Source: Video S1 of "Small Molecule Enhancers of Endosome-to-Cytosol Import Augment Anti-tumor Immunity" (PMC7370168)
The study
The authors screen approved drugs for effects on how internalised antigens get from endocytic compartments into the cytosol of dendritic cells, and examine how selected compounds, including prazosin, act on the cells.

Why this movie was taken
It is a live-cell test of endolysosomal membrane integrity in intact cells. The cells are MutuDCs, a mouse dendritic cell line, stably expressing galectin-3-YFP (shown in green). Galectin-3 is a cytosolic protein that binds carbohydrates on the luminal side of endolysosomal membranes if these are damaged. Two panels are stacked: top, control; bottom, 20 µM prazosin, with imaging started immediately after the drug was added. The exact control treatment is not stated for this movie. Imaged at 37°C on a swept-field confocal with a 100x objective, for about 40 min; the printed clock runs from 00:00 to 39:00 (read as min:s), and 196 frames give roughly 12 s per frame. Scale bars 10 µm.

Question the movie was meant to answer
Does the distribution of galectin-3-YFP in the cells change over time, and does it differ between control and prazosin-treated cells?

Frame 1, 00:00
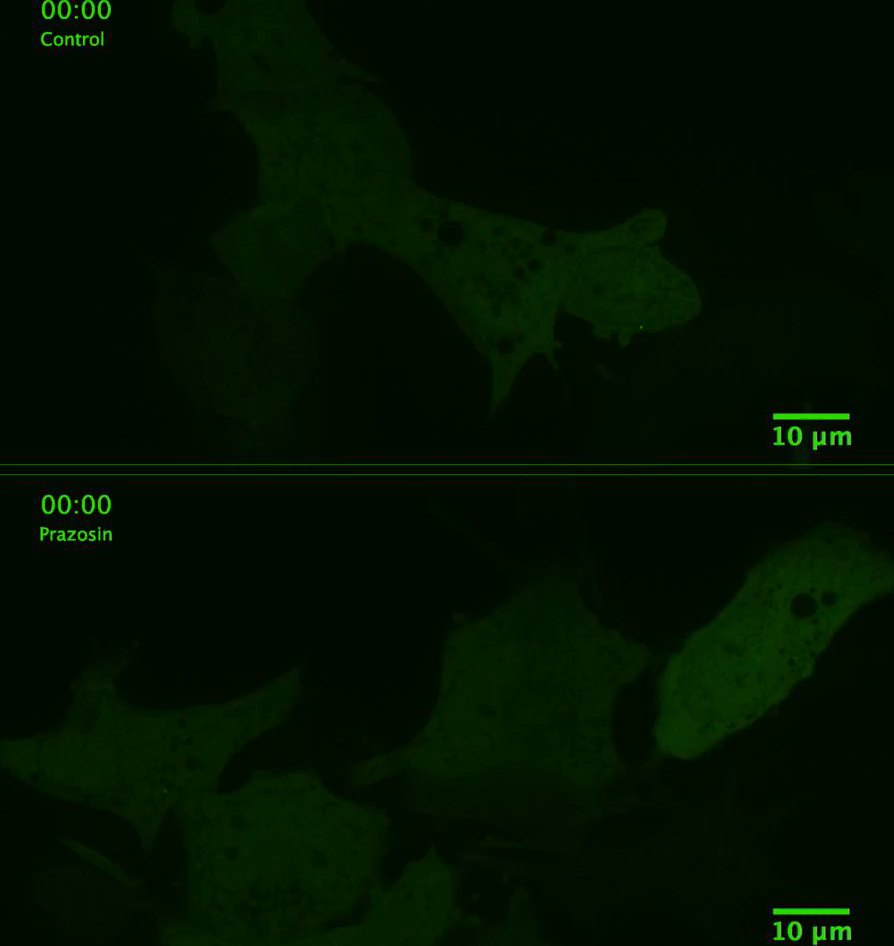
These mouse dendritic cells take up antigen into endosomes and lysosomes, where it is either degraded or, in part, escapes to the cytosol for cross-presentation on MHC class I. The membranes of those compartments normally keep the glycan-coated lumenal face away from cytosolic proteins. Galectin-3-YFP exploits that separation: while membranes are intact it has no lumenal sugars to bind and stays soluble, but a breach large enough to admit it lets it bind glycans and concentrate into bright puncta or rings. The experiment asks whether prazosin, a weakly basic drug that probably accumulates in acidic compartments, causes such breaches.

At the start, most endolysosomes in both groups appear intact to this reporter. Galectin-3-YFP is spread diffusely through the cells, and the round vacuoles, the largest roughly 3.5 to 4 µm across, exclude it and stand out as dark holes without bright rims. They are probably endosomes or macropinosomes, though the label does not identify them. Only isolated tiny specks appear, one in a control cell and one in a prazosin cell, perhaps rare background damage or small aggregates. Cells differ in overall brightness, most likely through reporter expression, so redistribution within each cell will be more informative than brightness between cells.

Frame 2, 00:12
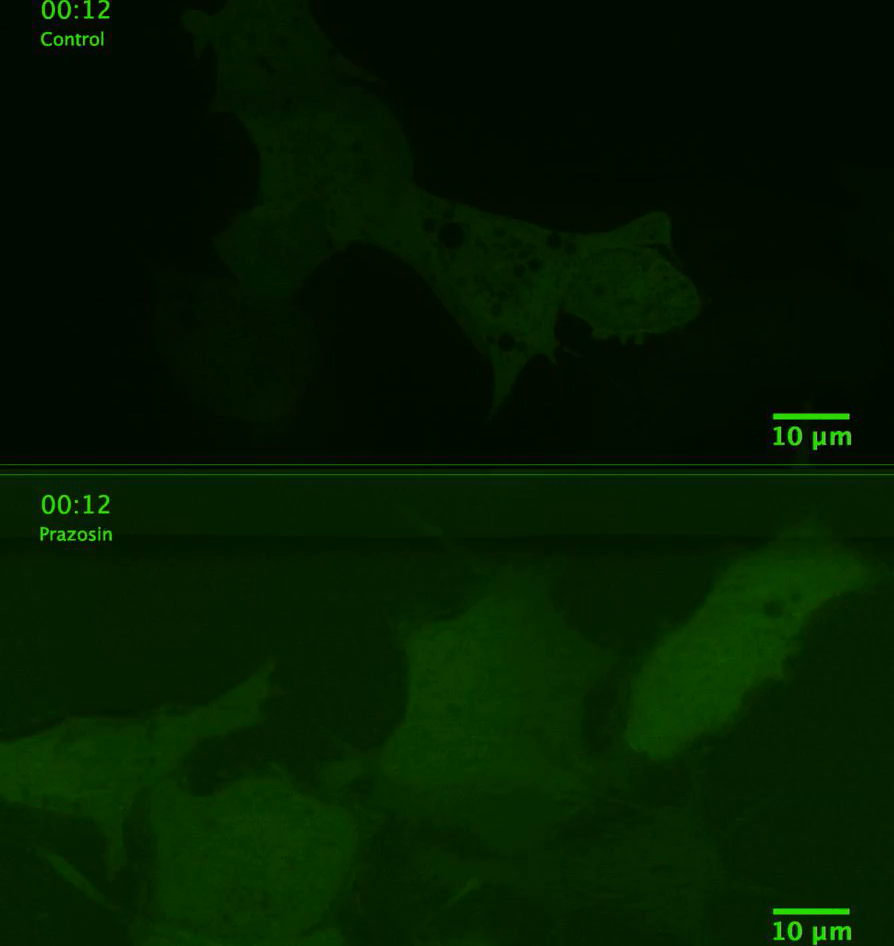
Galectin-3-YFP shows no recruitment in either group over these 12 seconds, so there is no sign yet of endolysosomal breaches large enough to admit it. In the control cells the reporter stays diffuse and the vacuoles remain dark and unrimmed. The tiny speck in one control cell is no longer visible. It may have moved out of the optical section, so it says little about damage. That cell's edge has remodelled from blunt lobes into short, finger-like projections, consistent with the ordinary actin-driven membrane activity of dendritic cells.

The prazosin-treated cells look brighter, but the cell-free background rises too, and the cells shift together and blur. This points to a focus, stage or illumination disturbance, perhaps linked to the recent drug addition, rather than more reporter or cell migration. The two large vacuoles in the brightest cell still exclude galectin-3-YFP, but the blur could hide small puncta, including the speck seen earlier.

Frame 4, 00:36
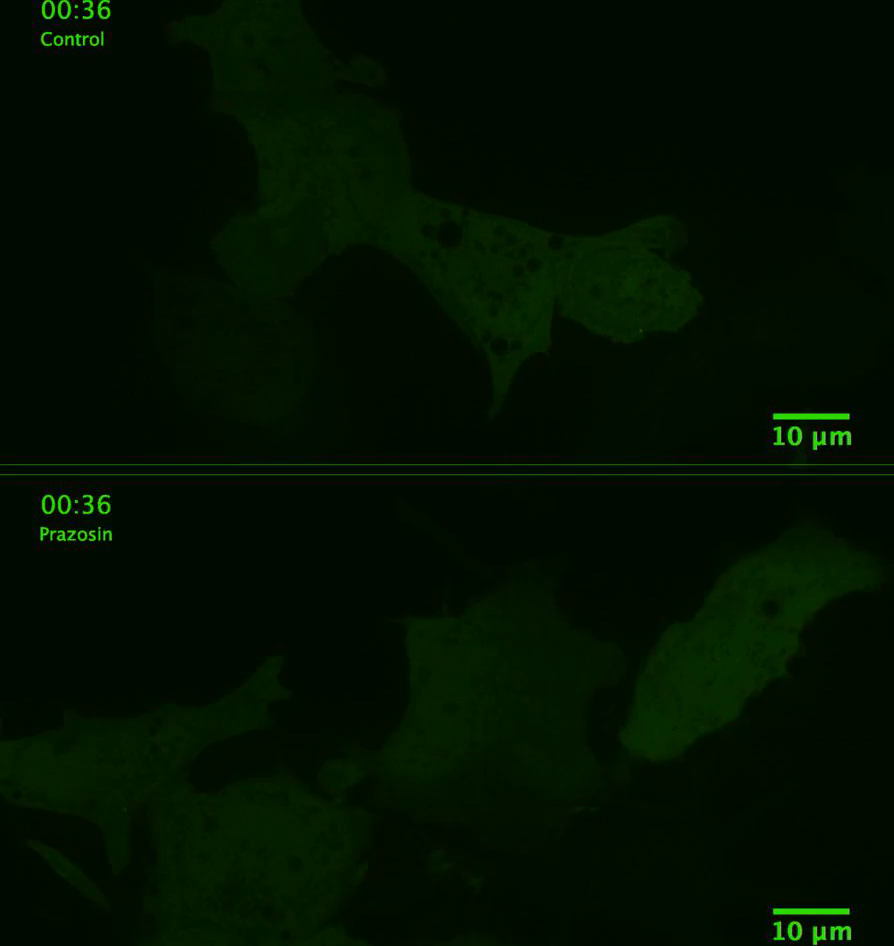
Galectin-3-YFP remains cytosolic in both groups, so within 36 seconds of imaging prazosin has caused no breach that this reporter detects. The earlier brightening of the prazosin-treated cells has reversed along with the cell-free background, which supports an optical disturbance rather than a change in the amount of reporter. The section probably now crosses these cells at another height: they lie about 4 µm from where they began, and the brightest cell's large vacuole spans about 2.6 rather than 3.4 µm, with its smaller companion missing. What can be seen of that vacuole still excludes galectin-3-YFP and has no bright rim. Smaller leaks, such as loss of protons, would not be reported here.

The control cells keep remodelling their edges. The finger-like projections have been reabsorbed into a smoother margin, the gap beside them has closed, and a small rounded lobe has appeared on the uppermost cell. Actin turnover probably drives this, and such ruffling can feed macropinocytosis, though no new vacuole is seen forming. A single faint speck near the remodelled margin lies within half a micrometre of where the speck stood at 00:00, so this is probably the same small body back in the section and too isolated to indicate widespread damage.

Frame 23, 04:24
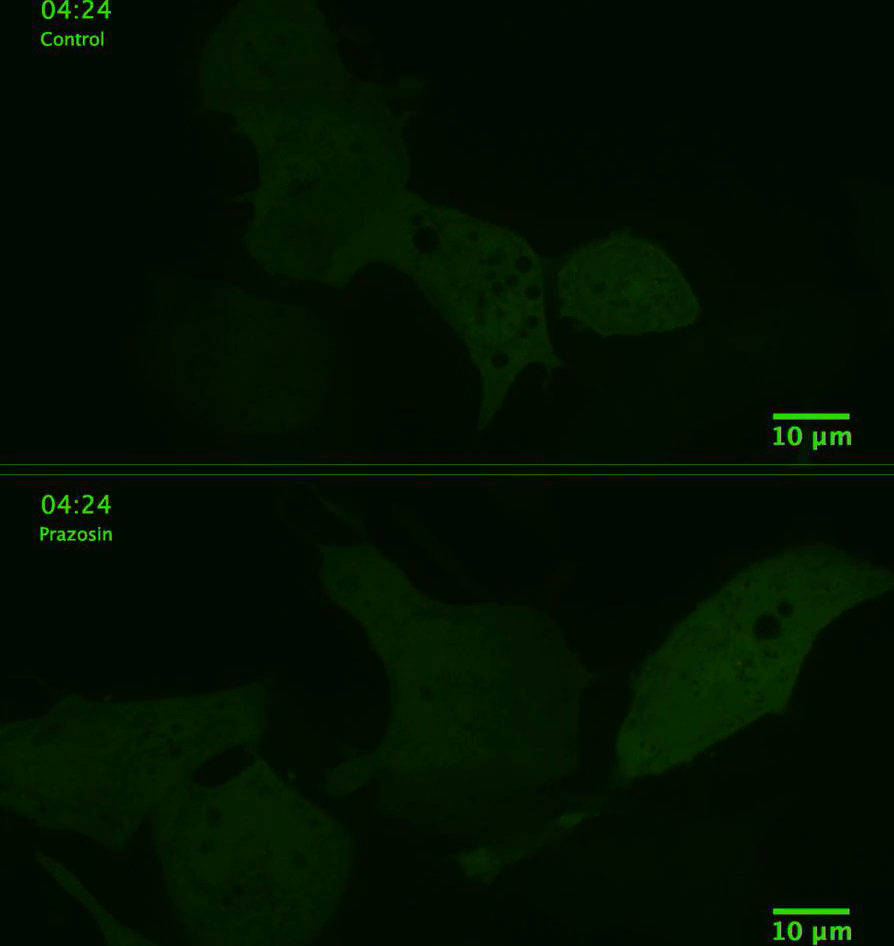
Endolysosomal membranes still hold galectin-3-YFP out in both groups nearly four minutes later. The reporter remains diffuse, and the vacuoles stay dark and unrimmed. A few faint specks in the brightest prazosin-treated cell are too weak and sparse to indicate recruitment.

Prazosin has not visibly swollen that cell's large vacuole. It measures about 3.5 µm, with a 2 µm companion, essentially the sizes seen at 00:00, so its smaller outline at 00:36 was most likely a different optical slice from which it has gradually returned.

Both groups remain motile. The lower prazosin-treated cell briefly holds two clear spaces just beneath its upper margin at 02:24. They are replaced by one larger space by 02:36, as fusion would do, and it is gone by 03:24. Their place and speed suggest macropinosomes or membrane folds closing and emptying. The central treated cell first put out thin projections, then a broad lobe by about 02:24 that has persisted, probably driven by actin. In the control, a lobe lying along the rounded cell, apparently continuous with its vacuolated neighbour, retracts and a gap opens between the two. Prazosin has therefore not stopped protrusion or probable fluid uptake at this stage.

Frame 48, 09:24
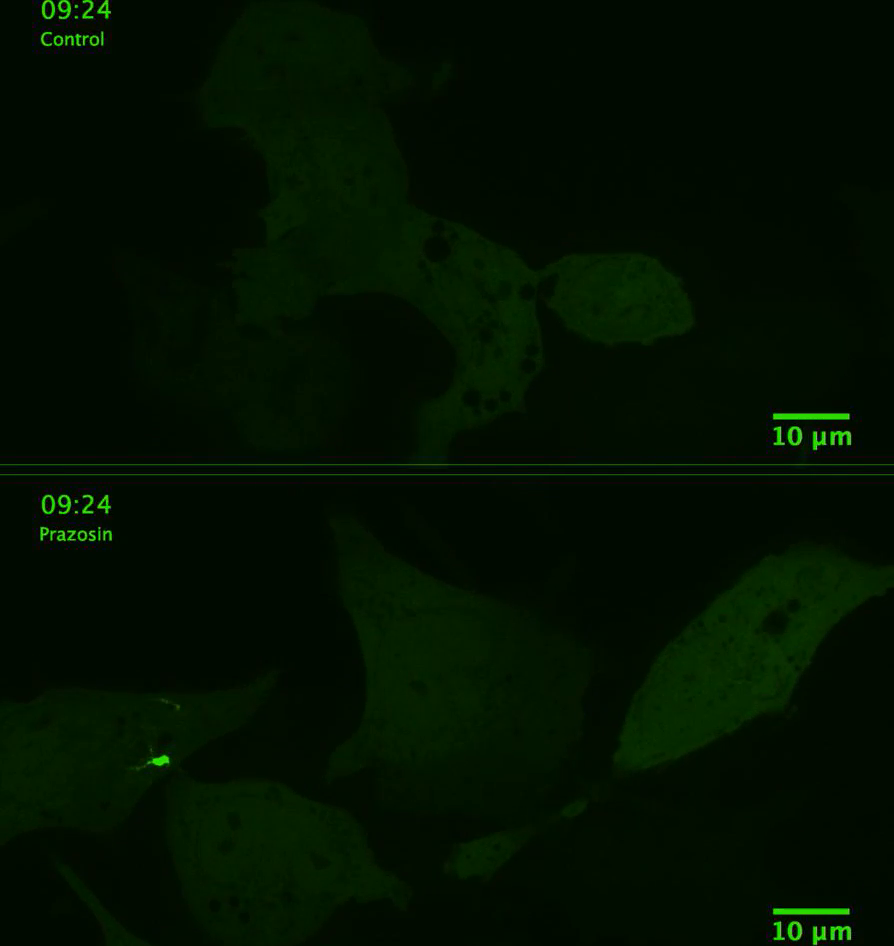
Endolysosomal membrane has probably been breached in one prazosin-treated cell, giving the first strong recruitment of galectin-3-YFP. In the leftmost cell, a faint speck near the edge facing its neighbour at 06:00 is bright within 12 seconds, becomes a streak by 06:36, then a compact body about 3 µm long by 07:48. This abrupt onset suggests that lumenal glycans were suddenly exposed and cytosolic reporter bound them quickly. No dark vacuole was visible at that spot beforehand, so the affected compartment was probably too small or thin to resolve. By 09:24 fine branches extend from the body and a second, fainter thread lies near the opposite edge. These shapes suggest tubular or clustered endolysosomes; dendritic-cell endosomes are known to form tubules (PMC7156633). Aggregation of the reporter remains possible.

The damage is selective: round vacuoles in the other prazosin-treated cells remain unrimmed, and the brightest cell's large vacuole is unchanged in size. In the lower cell another clear space opens beneath the margin at 05:36 and shrinks away by about 06:12 without attracting the reporter.

Control cells show no recruitment, though they stay motile: the vacuolated cell extends a new protrusion and regains contact with its rounded neighbour. One responding cell does not yet establish a drug effect.

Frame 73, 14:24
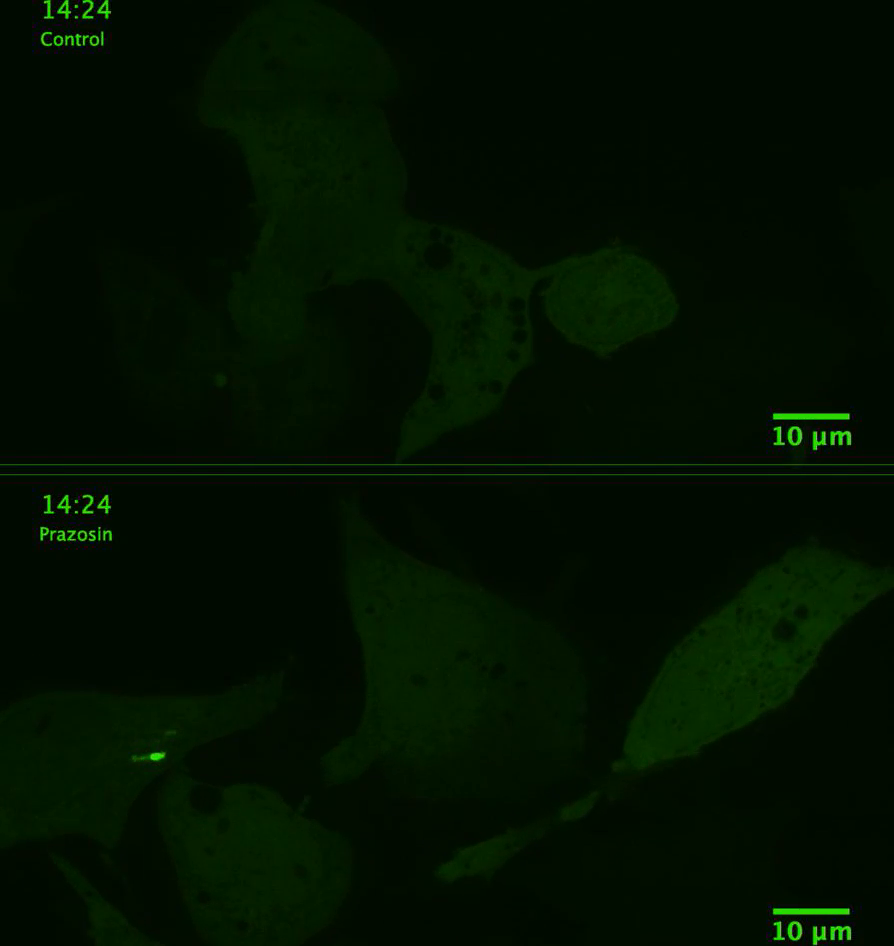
Endolysosomal damage has probably now occurred in a second prazosin-treated cell, although only briefly. In the leftmost cell's lower neighbour, galectin-3-YFP appears as a short spot at 10:48, becomes a streak about 2 to 4 µm long by 11:24, and shortens to a spot about 1 µm wide by 12:12. From 12:36 this disperses into a few dim puncta a few micrometres apart, almost gone by 14:24. Breakup of a damaged tubule or cluster fits this sequence; repair, degradation or movement out of the optical section could then explain the loss.

The first cell's bright body has persisted for more than six minutes, so its glycans probably remain exposed. Its threads became more prominent around 10:12 to 11:00, then dwindled, leaving a compact body with a short tail and one faint remnant. This changing shape suggests mobile tubules, perhaps retracting or clustering.

The lower cell also has a new, unrimmed vacuole-like space about 4 µm wide at its upper margin, perhaps a macropinosome or a closing membrane fold. In the control, a speck under 1 µm at the rounded cell's edge shows between 09:48 and 10:24, and a dim body persists beside another cell; neither resembles strong recruitment. Two responding cells strengthen the case for a drug effect, but the sample is small.

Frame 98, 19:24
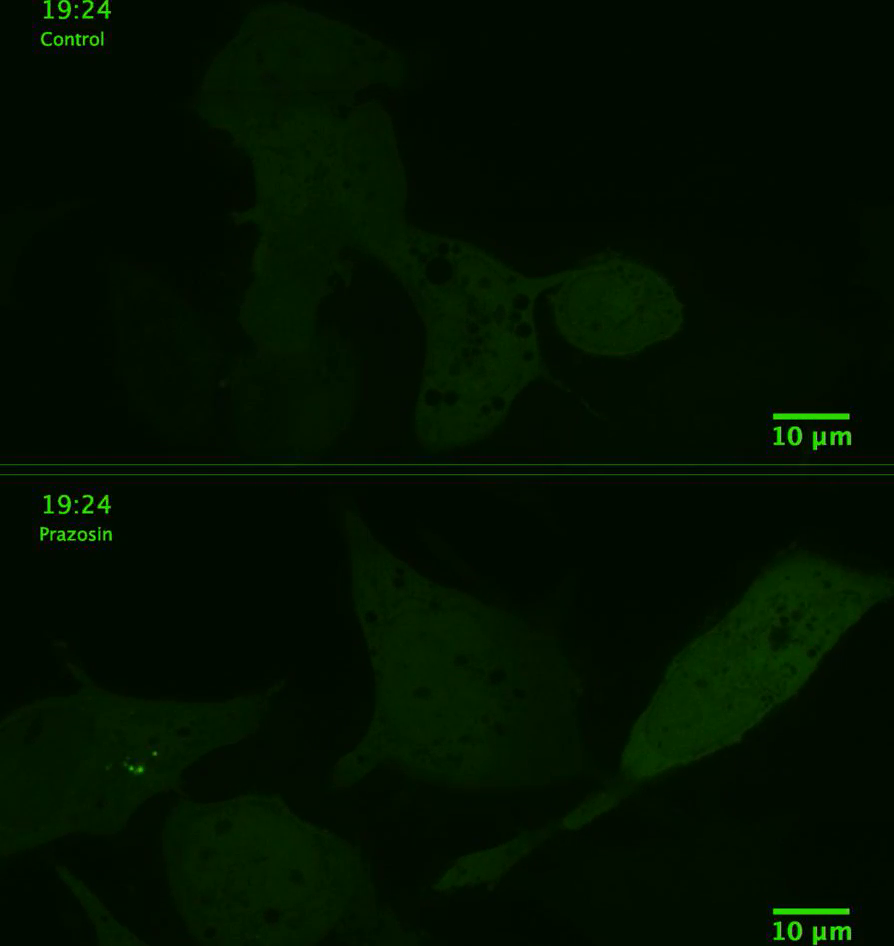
The damaged compartment in the leftmost prazosin-treated cell breaks up while keeping its galectin-3-YFP. The compact body is shrinking by 16:00, and by 16:48 it has become several separate puncta. These shift position but stay within a few micrometres of each other, and by 19:24 they are smaller and dimmer. Such behaviour fits a tubule dividing or clustered damaged vesicles moving apart better than a solid reporter aggregate. Falling signal could mean repair, degradation by lysophagy or movement out of the section; the reporter alone cannot tell these apart.

Damage has not spread visibly. The lower cell shows only a speck from 14:36 to about 15:24, gone by 16:00, and its large marginal space disappeared just as quickly, favouring a membrane fold or change of plane. Vacuoles in the other treated cells remain unrimmed.

The rounded control cell shows a small speck repeatedly at the edge facing its neighbour, around 15:00 to 15:24, at 17:00 and again at 17:48. It stays under 1 µm and never grows into a cluster, so it may mark a low background of damage or one small body passing through the section. The vacuolated control cell retracts its pointed tail into a blunt end and later shows a fine filament. Its many vacuoles still exclude galectin-3-YFP, so vacuolation itself does not indicate rupture.

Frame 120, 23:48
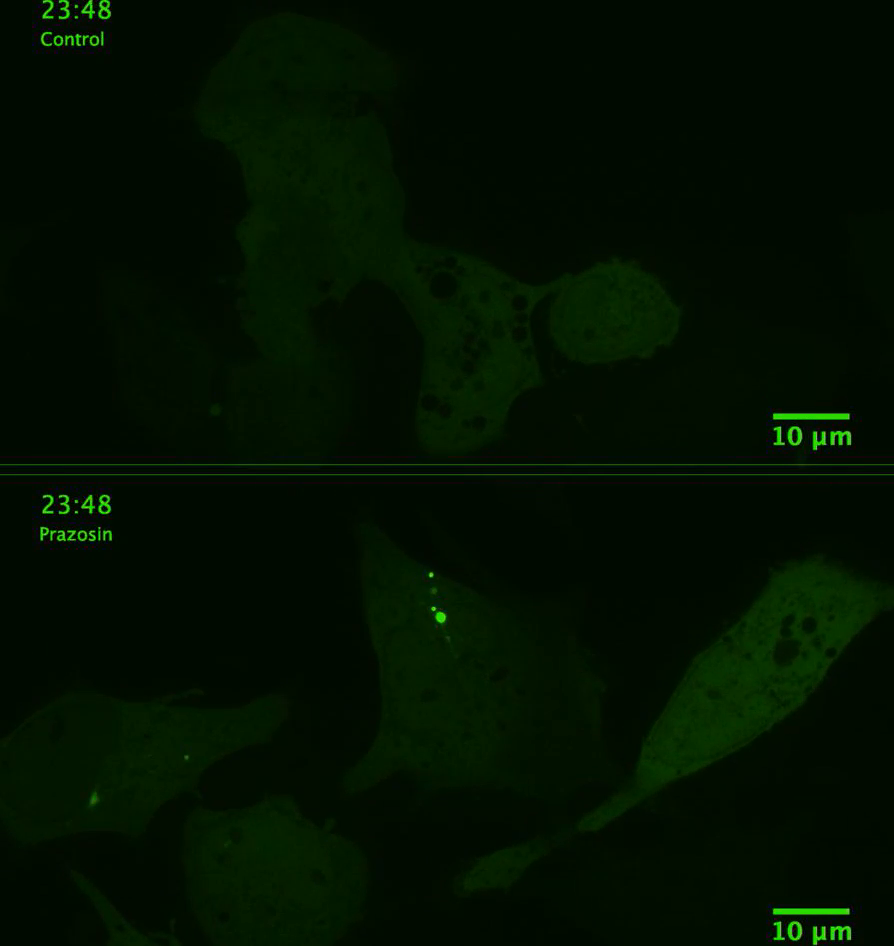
Endolysosomal rupture has probably now reached the central prazosin-treated cell, making it the third to respond, and here a visible vacuole appears involved. Two touching dark vacuoles about 1 µm wide lie near the upper margin until 19:24. At 19:36 a galectin-3-YFP punctum appears less than 2 µm away; the upper vacuole is already gone, the lower is fading, and neither can be seen by 20:00. Collapse, or cytosol entering through the breach, would explain both changes, although fusion or a shift of plane could also erase a vacuole. The punctum grows into an elongated body with small puncta beside it by 21:36, then resolves by 23:48 into a round body about 1.4 µm wide with smaller puncta in a line. It also moves several micrometres inward, further than the cell shifts, perhaps along microtubules.

In the leftmost cell, most earlier puncta fade by about 21:48, leaving one speck, while a diffuse patch near the lower edge at 23:00 condenses into a bright body. This suggests renewed damage, or a damaged compartment entering the section. The lower cell shows a faint streak beside a vacuole from about 21:24.

The brightest cell's vacuoles remain unrimmed. Control vacuoles also exclude the reporter; besides the dim body beside one cell, the rounded cell's small edge speck returns only briefly, at 22:12.

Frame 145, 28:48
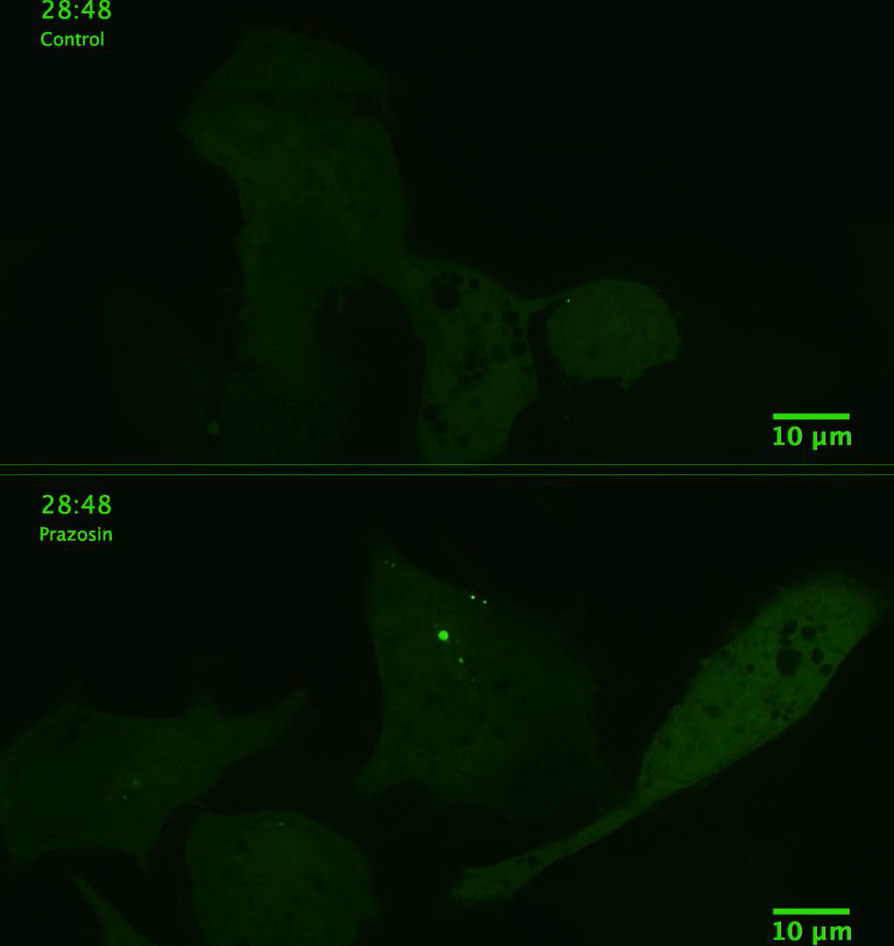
Galectin-3-YFP now behaves differently on separate damaged compartments within the central prazosin-treated cell. The round body stays bright and about 1.3 µm wide for the full five minutes, so its lumenal glycans probably remain exposed. Its small companions separate from it: one punctum about 2 µm away at 24:36 seems to move toward the cell margin, where two puncta lie about 6.5 to 7 µm from the body by 28:48. Part of that separation comes from the body, which travels almost 3 µm inward while nearby vacuoles in the same cell shift only about 1 µm. Motor transport of damaged vesicles or tubule fragments in opposite directions could explain this. Fainter puncta also appear on the inner side of the body.

In the leftmost cell, the lower body dims within a minute and only faint, scattered puncta remain, consistent with repair, clearance or focus change. The lower cell has a small punctum at its upper margin from 24:36 that lasts for the rest of this interval, ending as a short marginal streak, which hints at limited renewed damage.

The brightest cell's vacuoles stay unrimmed. In the control, only the rounded cell's edge speck returns, now visible almost continuously from 27:36. It remains far smaller than the treated cells' bodies, so large or clustered recruitment is still seen only with prazosin.

